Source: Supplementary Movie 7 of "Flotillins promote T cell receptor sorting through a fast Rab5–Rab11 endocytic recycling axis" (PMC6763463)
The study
The authors use photoactivatable proteins, TIRF and optogenetics in live Jurkat T cells, on glass coated with activating anti-CD3ε and anti-CD28 antibodies, to follow how the T cell receptor subunit TCRζ moves through endosomes and back to the plasma membrane.

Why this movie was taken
It tests whether the spatial arrangement of Rab11a or Rab5 endosomes matters for TCRζ recycling. Wild-type cells express Cry2clust (not imaged), which oligomerises in blue light and binds CIB1-tagged proteins. Four panels, left to right: mCherry-Rab11a (control, no CIB1), CIB1-FuGeneRed-Rab11a, mCherry-Rab5 (control), CIB1-FuGeneRed-Rab5 (the written description says Rab11a for the last; the frame label says Rab5). Magenta: Rab protein. Cyan: photoactivated TCRζ-PSCFP2. After blue-light exposure, TCRζ-PSCFP2 was two-photon photoactivated 2.5 µm inside the cell, in a region described as marked by a red circle, for 10 frames. Frames 30 s apart; labelled planes z = 1 µm (Rab11a pair) and z = 0 µm (Rab5 pair). No clock or scale bar is visible in the frames supplied.

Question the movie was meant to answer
Where does photoactivated TCRζ signal appear over time, and does this differ between control and CIB1-tagged Rab cells?

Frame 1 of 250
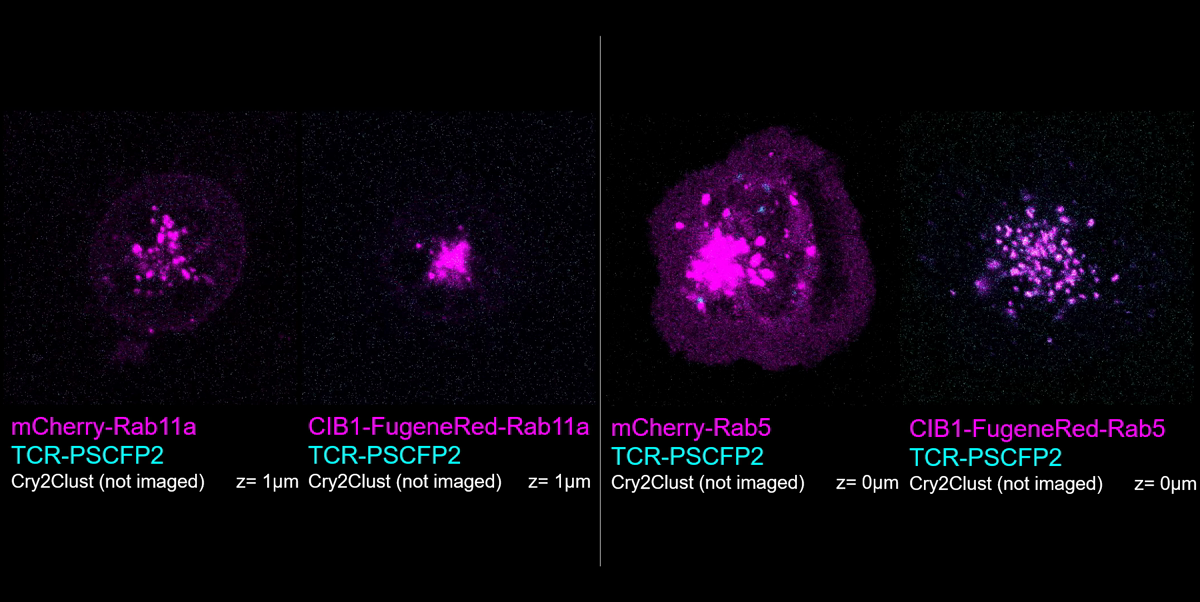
These T cells sit on antibody-coated glass that mimics an antigen-presenting cell by engaging CD3 and CD28. In T cells generally, engaged receptors are internalised into Rab5 early endosomes, and some return to the surface through recycling compartments, many carrying Rab11a and gathered near the centrosome (PMC6616304). Here Cry2clust, oligomerised by blue light, should crosslink CIB1-tagged Rabs and so tether their endosomes, while mCherry-tagged Rabs lack CIB1 and should stay free. Photoactivating TCRζ-PSCFP2 only deep in the cell then tests whether internal receptor still reaches other compartments and the membrane at the glass.

This is the state after blue light but before photoactivation: the mCherry-Rab5 cell has a few faint TCRζ spots, and the CIB1-Rab5 cell a weak signal that follows its Rab5 puncta, so later overlap there is poor evidence of receptor. CIB1-Rab11a endosomes are packed into one compact mass, whereas control Rab11a vesicles are more scattered, as expected from crosslinking, although natural pericentrosomal gathering could look similar. CIB1-Rab5 forms many separate puncta with almost no cytosolic Rab5. In the companion aggregation movie, blue light drew cytosolic CIB1-Rab5 onto fewer, larger puncta of this kind, so this is probably its clustered state. Control Rab5 keeps a cytosolic pool, and its large aggregate is probably natural or due to expression, since a similar one precedes blue light in that movie.

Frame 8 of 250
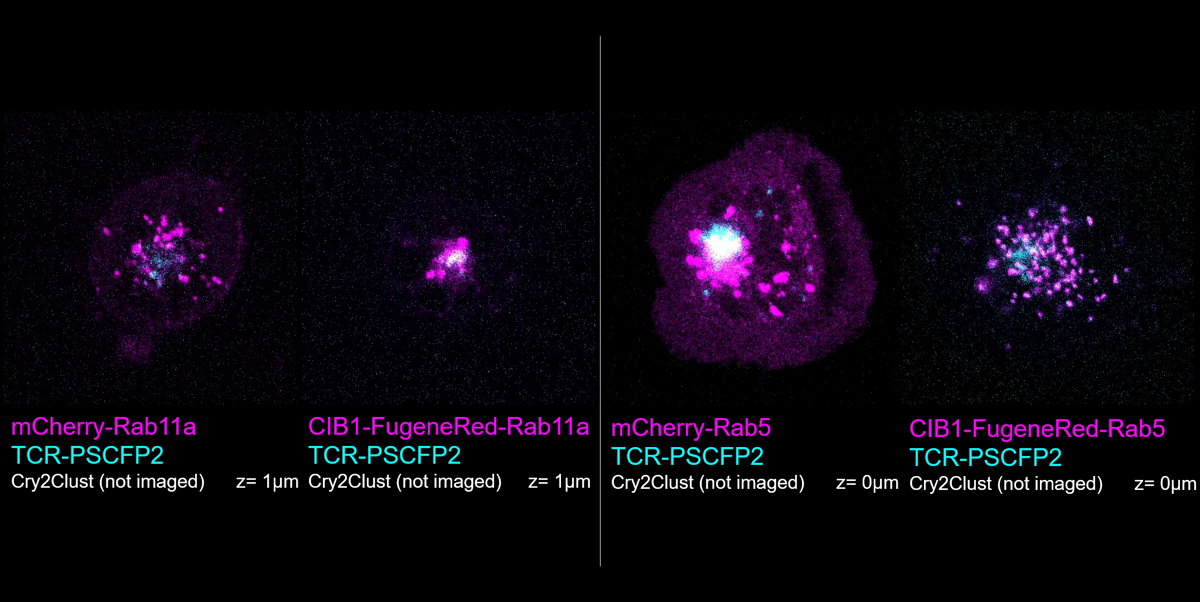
Photoactivation has begun to create a visible cohort of internal TCRζ in all four cells. This is only the second image, about 30 s on by the stated interval, because each image is held for about six movie frames. The signal is still local, so it mostly marks receptor converted where it already resided, or just above the imaged plane, rather than receptor delivered to the membrane. In control Rab11a cells TCRζ lies among the vesicles with little overlap, whereas in the CIB1-Rab11a cell it coincides with the compact mass, where crowding makes overlap hard to interpret.

The mCherry-Rab5 cell has the strongest pool, filling one side of the Rab5 aggregate and extending slightly beyond it, so some receptor probably sits in neighbouring Rab5-poor compartments. Two of its outlying TCRζ spots were already in nearly the same places before activation, so they are not evidence of export. Its aggregate has tightened and its satellite endosomes have rearranged, showing active endosome movement. CIB1-Rab5 puncta remain separate, with TCRζ concentrated on one side of the group.

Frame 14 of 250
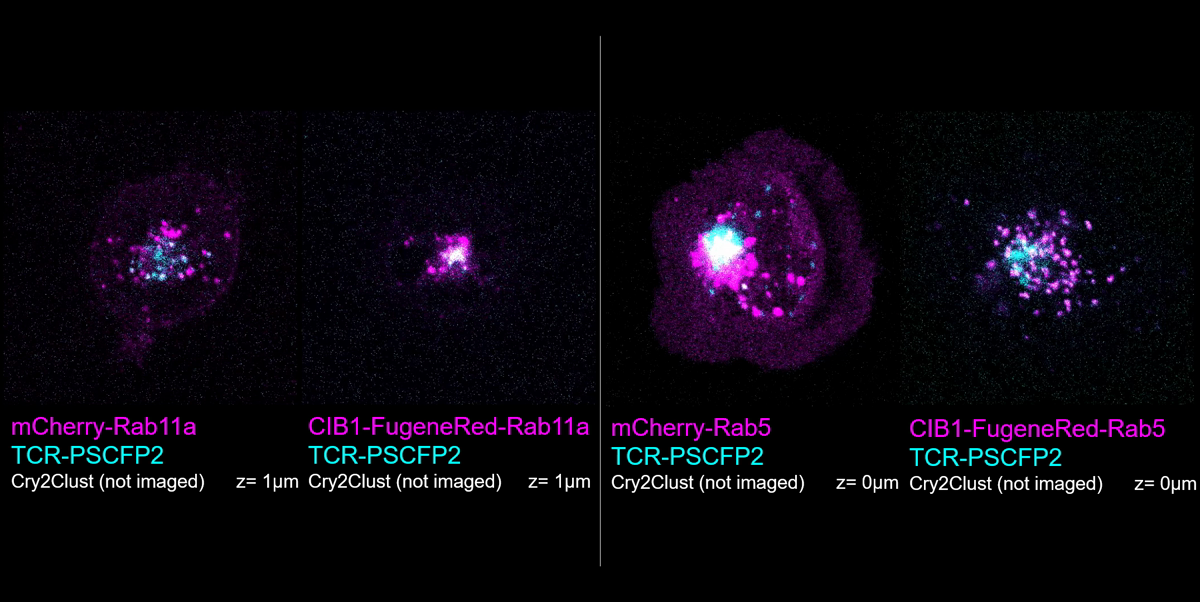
Internal TCRζ is still being photoactivated, so its growing signal is partly new conversion, but some may already lie beyond the pool, most clearly in the mCherry-Rab5 cell. One image later, about 30 s by the stated interval, its main pool is larger beside and within the Rab5 aggregate, and more faint TCRζ spots lie outside it, several along the edge of the central, Rab5-poor area. One small Rab5 endosome next to the aggregate now carries TCRζ, so some receptor is probably moving in Rab5 carriers, while other outlying spots lack Rab5. Two spots present before activation have barely moved while Rab5 endosomes rearranged around them, suggesting anchored structures or clusters at the contact membrane; fusion itself is not seen.

In the control Rab11a cell, TCRζ has resolved into more distinct puncta, a few overlapping Rab11a, but remains central. The CIB1-Rab11a mass still holds its TCRζ with no clear outlying spots, and CIB1-Rab5 puncta remain separate, with TCRζ on the same side. These cells differ in brightness, so weaker spread does not yet show blocked recycling.

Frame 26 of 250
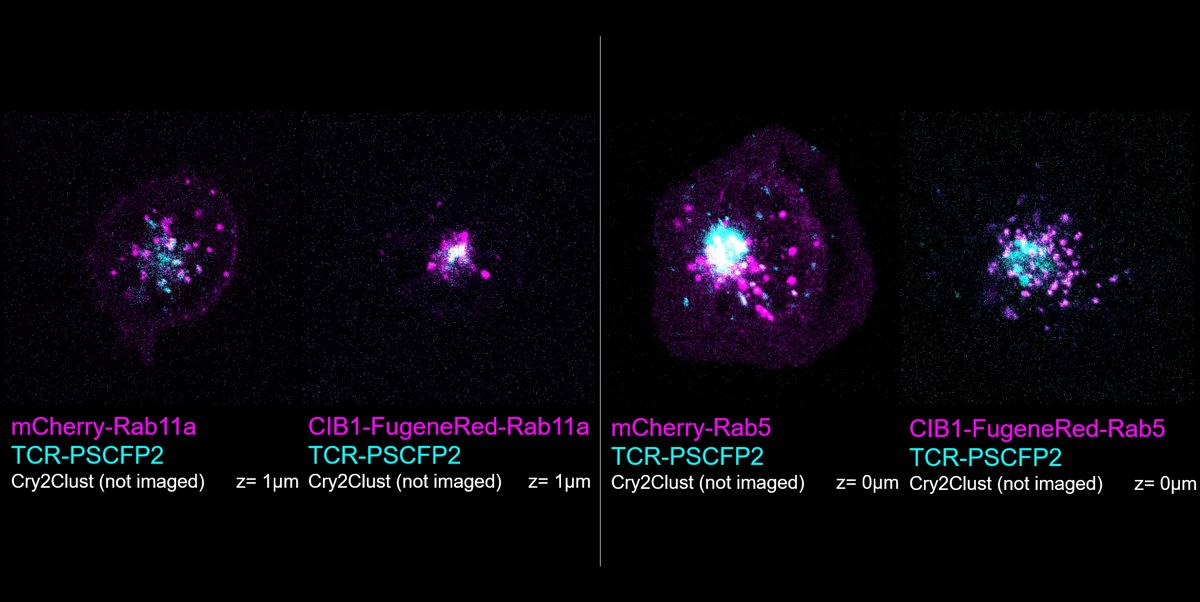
Internal TCRζ is now spreading outward in the mCherry-Rab5 cell, although photoactivation is still adding to the pool. Over two images, about one minute by the stated interval, its Rab5 aggregate breaks up at one side into separate endosomes, several carrying TCRζ; fading of the label exaggerates the loosening. One double-positive endosome appeared beyond the aggregate midway but is no longer there, and others now lie on the opposite side, some elongated and pointing away from the pool. This suggests tubulation or fast transport, probably along microtubules. Outlying TCRζ spots have roughly doubled, about half without detectable Rab5, and some now lie in the outer lamella. Receptor may be leaving Rab5 compartments for other carriers or the contact membrane. The main pool keeps brightening, so only a small fraction has left.

Control Rab11a vesicles have dispersed toward the periphery while TCRζ stays mostly central. CIB1-Rab11a still holds its TCRζ in a compact mass, although a few Rab11a vesicles lie outside it. In the CIB1-Rab5 cell, TCRζ covers a somewhat wider area among the puncta, with only very faint outliers; continued photoactivation could explain this, so it does not yet show movement.

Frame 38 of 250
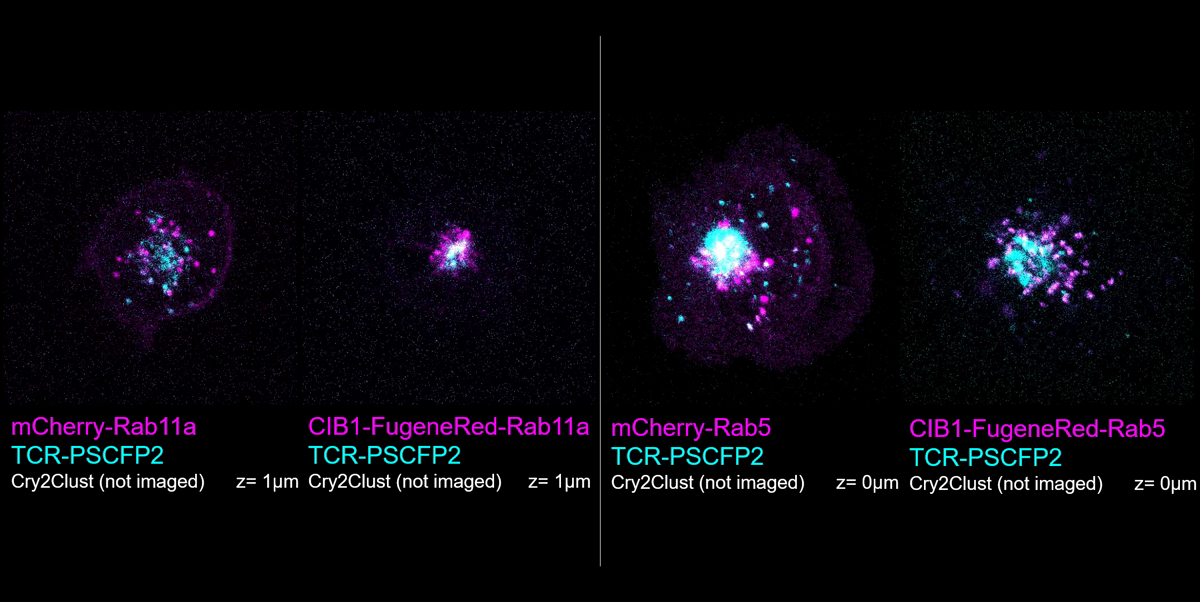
Control cells expressing mCherry-Rab5 continue to distribute TCRζ away from the internal pool, which photoactivation is still topping up. Over two images, about one minute by the stated interval, their Rab5 endosomes first gathered back against the main pool while outlying spots thinned; then more distinct TCRζ spots appeared around the Rab5-poor area and out on the far side. Only about half overlap Rab5, so some receptor has probably left early endosomes for other carriers or for clusters at the contact membrane, though a small focus shift could also hide and reveal existing spots. A short chain of Rab5 endosomes trails away from the pool and ends in one carrying TCRζ, suggesting transport along a shared track. The main pool stays bright, so export remains small.

Control Rab11a vesicles have partly drawn back inward, but two TCRζ spots appear well away from the centre, one near the margin and one farther round, both with Rab11a, the first sign of outward carriers in that cell. CIB1-Rab11a is again fully compact, its outlying vesicles gone, and TCRζ remains within it or just at its edge. CIB1-Rab5 puncta still surround the TCRζ pool, now in coarser patches with few outliers.

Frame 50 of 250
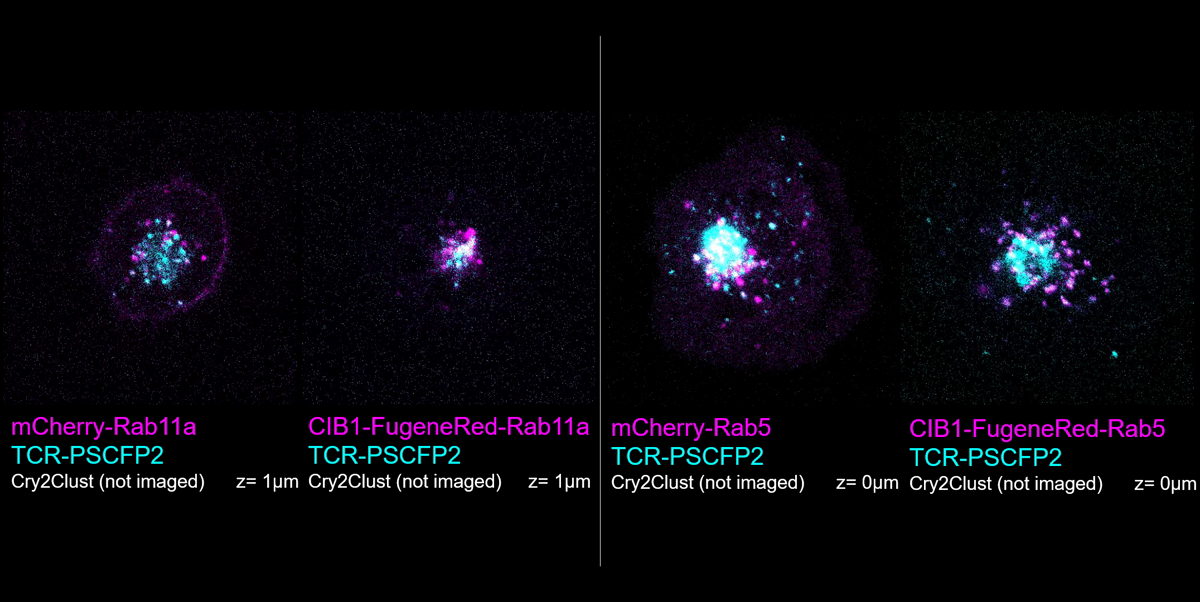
Rab5 endosomes in the control cell are moving back to the TCRζ pool and mingling with it, perhaps exchanging cargo, while receptor continues to appear beyond them. The outward chain is gone within one image, about 30 s by the stated interval; a short elongated Rab5 structure bearing TCRζ then lies against the pool, followed by several double-positive endosomes along that margin, which would fit tubulation and sorting. TCRζ spots without detectable Rab5 still populate the far side, and one lies farther out in the lamella. A TCRζ spot on the near side is still there after the first 30 s, then vanishes, so it was not permanently anchored; movement, fusion or leaving the focal plane could explain this.

The CIB1-Rab5 cell now has a distinct Rab5-negative TCRζ spot far from its central pool, where only a very faint one lay before. Some receptor may therefore reach the periphery despite the tag, though this cell's edge is not visible.

CIB1-Rab11a loosens slightly, with TCRζ just outside its mass. Control Rab11a cells withdraw a small protrusion and round up, their outline at this height now about a quarter smaller than at the start, as vesicles gather inward around TCRζ puncta; TCRζ spots with Rab11a remain near the margin.

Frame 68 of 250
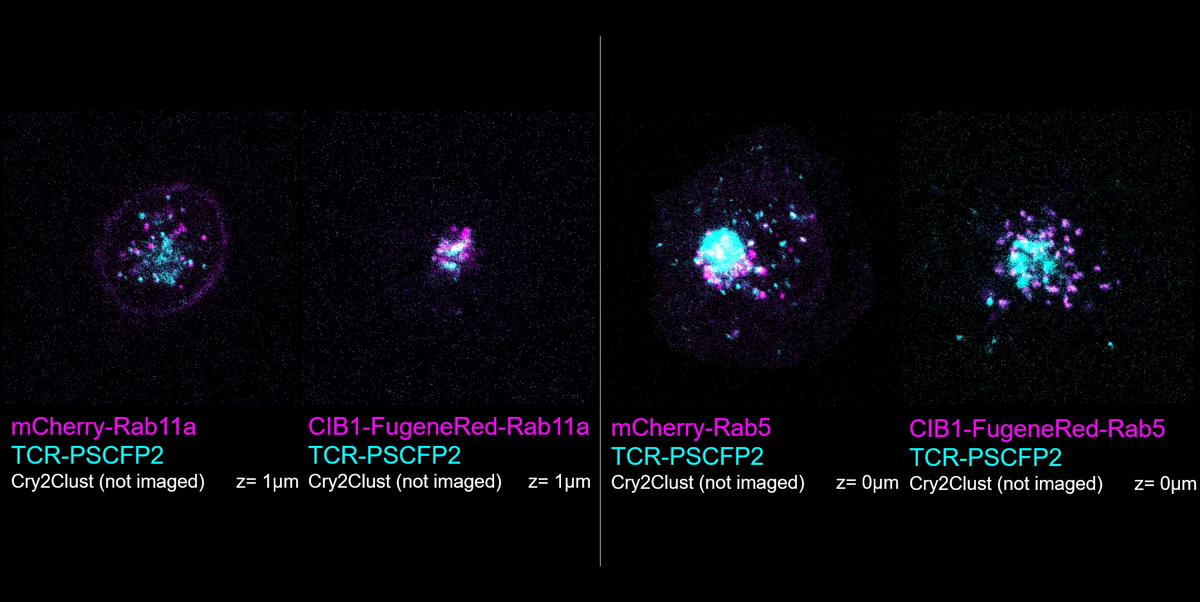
Photoactivation is now ending, since TCRζ signal in all four cells stops rising and dips by the end of the interval, so spread from here on reflects redistribution rather than new conversion. The CIB1-Rab5 cell still places some TCRζ outside its pool. The distant Rab5-negative spot, about two minutes old by the stated interval, has shifted only slightly, so it may be receptor held at the contact membrane. Midway a second spot appears on the other side; by the end more TCRζ lies there and between it and the pool, including one brighter cluster near Rab5 puncta, suggesting a favoured export route. Its Rab5 endosomes remain separate.

In control Rab5 cells, Rab5 endosomes first scatter across the Rab5-poor area, largely without TCRζ; later several double-positive endosomes lie there, among many TCRζ spots without detectable Rab5. Receptor is probably being sorted between carriers, although the Rab5 label has faded severely, so faint Rab5 on spots could be missed. The main pool stays bright.

Control Rab11a cells now carry TCRζ puncta farther from the centre, most with some Rab11a, and a thin TCRζ line begins to follow the cell outline, about twice as strong as at the start. CIB1-Rab11a has recompacted around its TCRζ, with no clear distant spots, though its signal is weak.

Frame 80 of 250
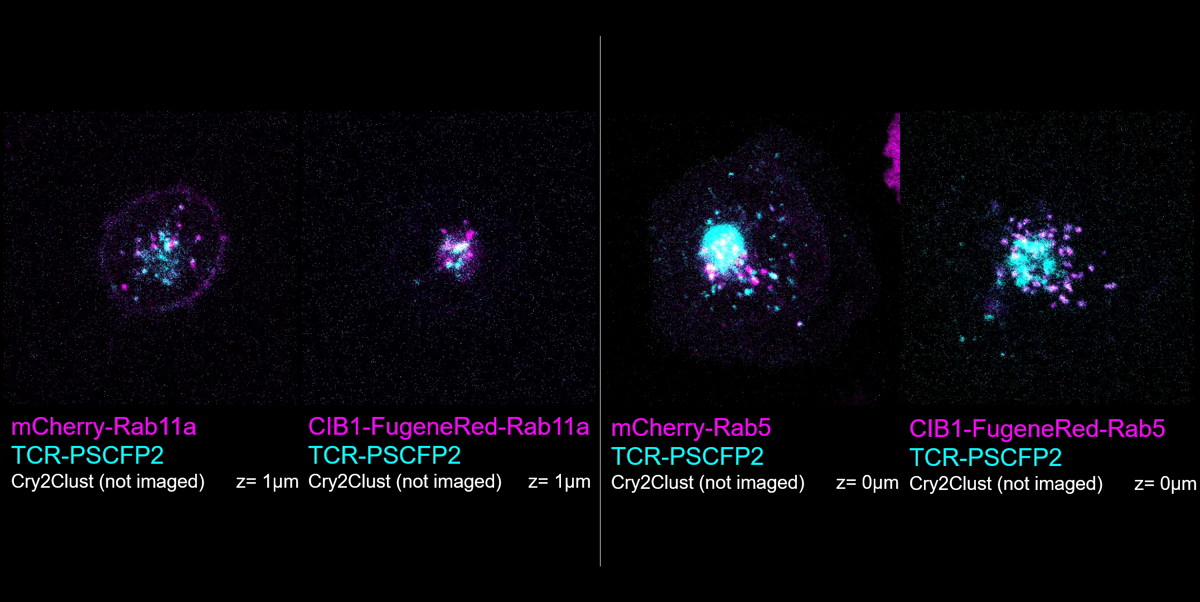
The control Rab5 endosomes are shifting from scattered positions to one flank of the TCRζ pool, while most receptor outside it lacks detectable Rab5. Midway through this minute, by the stated interval, an elongated double-positive endosome lies just beyond the pool, pointing away from it. It is then gone, and many smaller TCRζ spots remain across the central area. This fits a tubular sorting intermediate passing cargo to Rab5-poor carriers, though fission was not seen and it may have left the plane. One compact double-positive endosome now lies farther toward the edge, so some receptor still travels with Rab5.

In the CIB1-Rab5 cell, the distant spot has vanished after about two and a half minutes, so it was not permanently held. On the opposite side, one peripheral TCRζ spot stays nearly fixed while others come and go, which could be a longer-lived site beside mobile carriers.

CIB1-Rab11a still confines nearly all its TCRζ; one faint outlier is not convincing export. Control Rab11a cells keep most TCRζ central, but by the end two TCRζ spots lie close to the margin beside a larger Rab11a vesicle that carries little, and others lie partway out with Rab11a. The TCRζ line along their outline continues to strengthen.

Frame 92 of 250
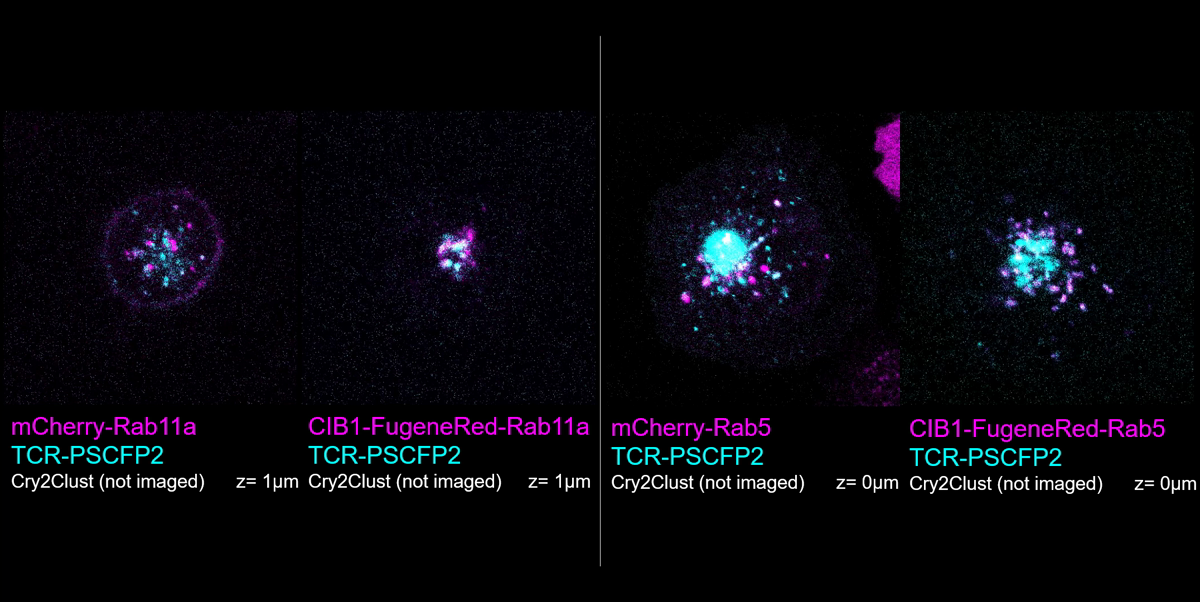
TCRζ now appears to leave the control Rab5 cell's pool along a tubule. A thin, straight process carrying TCRζ, with a beaded, brighter outer part and perhaps a little Rab5, points from the pool into the Rab5-poor area. It was absent one image earlier, about 30 s by the stated interval. This fits membrane pulled along a microtubule, the best support so far for tubular sorting, although closely spaced vesicles on one track could look similar and scission is not seen. Midway, TCRζ spots lay farther out, one beside a Rab5 endosome; most had gone or been replaced by the end, so many are probably mobile carriers. Several Rab5 endosomes have dispersed outward with little TCRζ, while one double-positive endosome lies beyond the pool.

In the CIB1-Rab5 cell, outlying TCRζ has thinned and the nearly fixed spot, present for about a minute and a half, has shifted or been replaced, weakening the case for a lasting site.

CIB1-Rab11a still confines TCRζ to its mass, which is resolving into a few discrete puncta, without the earlier faint outlier. Control Rab11a cells hold most TCRζ centrally in discrete puncta, but TCRζ spots again touch the margin midway and one lies near it at the end, while the TCRζ line along the outline stays well above its starting level.

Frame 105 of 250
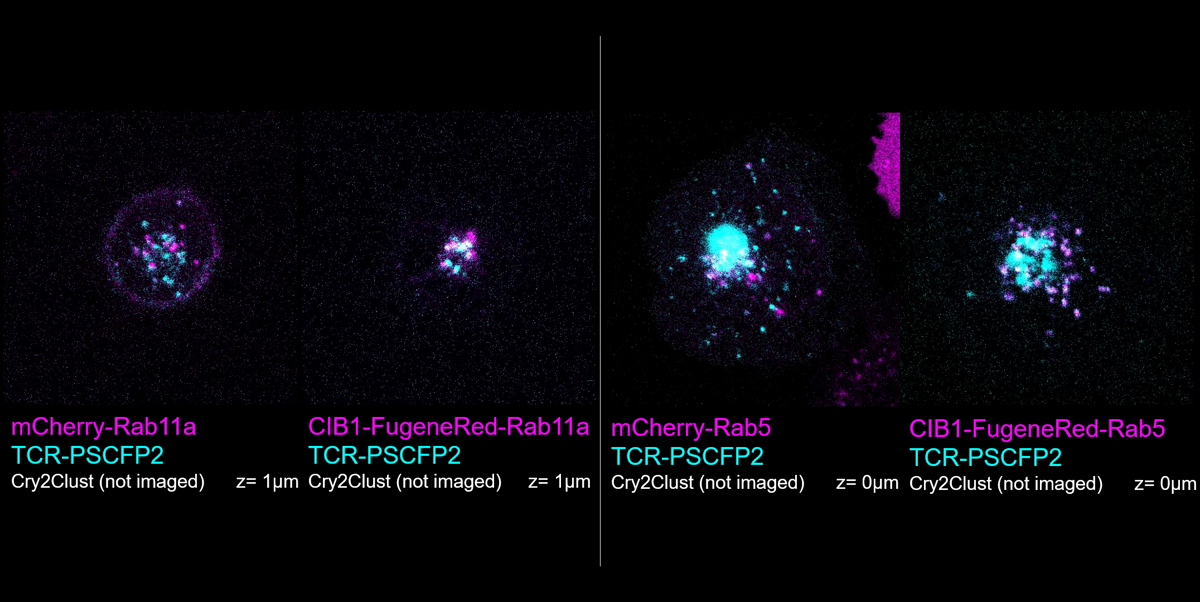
The control Rab5 cell now spreads TCRζ more widely, mostly in structures without detectable Rab5. Within 30 s, by the stated interval, the thin process is gone, and Rab5 endosomes have drawn back against one flank of the pool while small TCRζ spots lie in a broad arc across the Rab5-poor area and into the lamella. The process may have fragmented into some of these carriers, but retraction or loss of focus is equally possible. A diffuse TCRζ signal over the thin lamella has also risen by about 40% since the start, although photoactivation has stopped and Rab5 there has faded, so some receptor has probably entered the contact membrane.

By the end, a TCRζ spot abuts a Rab5 endosome well away from the pool, and a short row of TCRζ spots leads to a weakly double-positive structure near the cell edge. These would fit sorting away from Rab5 even at the periphery, and carriers sharing a track. The pool remains bright.

CIB1-Rab5 keeps TCRζ central, in coarser clumps, with a few sparse outliers at changed positions, so outward traffic probably continues weakly. CIB1-Rab11a still confines its TCRζ. Control Rab11a cells keep one TCRζ punctum close to the margin, and TCRζ along their outline is now about three times its starting level while Rab11a there has not risen, which suggests receptor arriving at the plasma membrane.

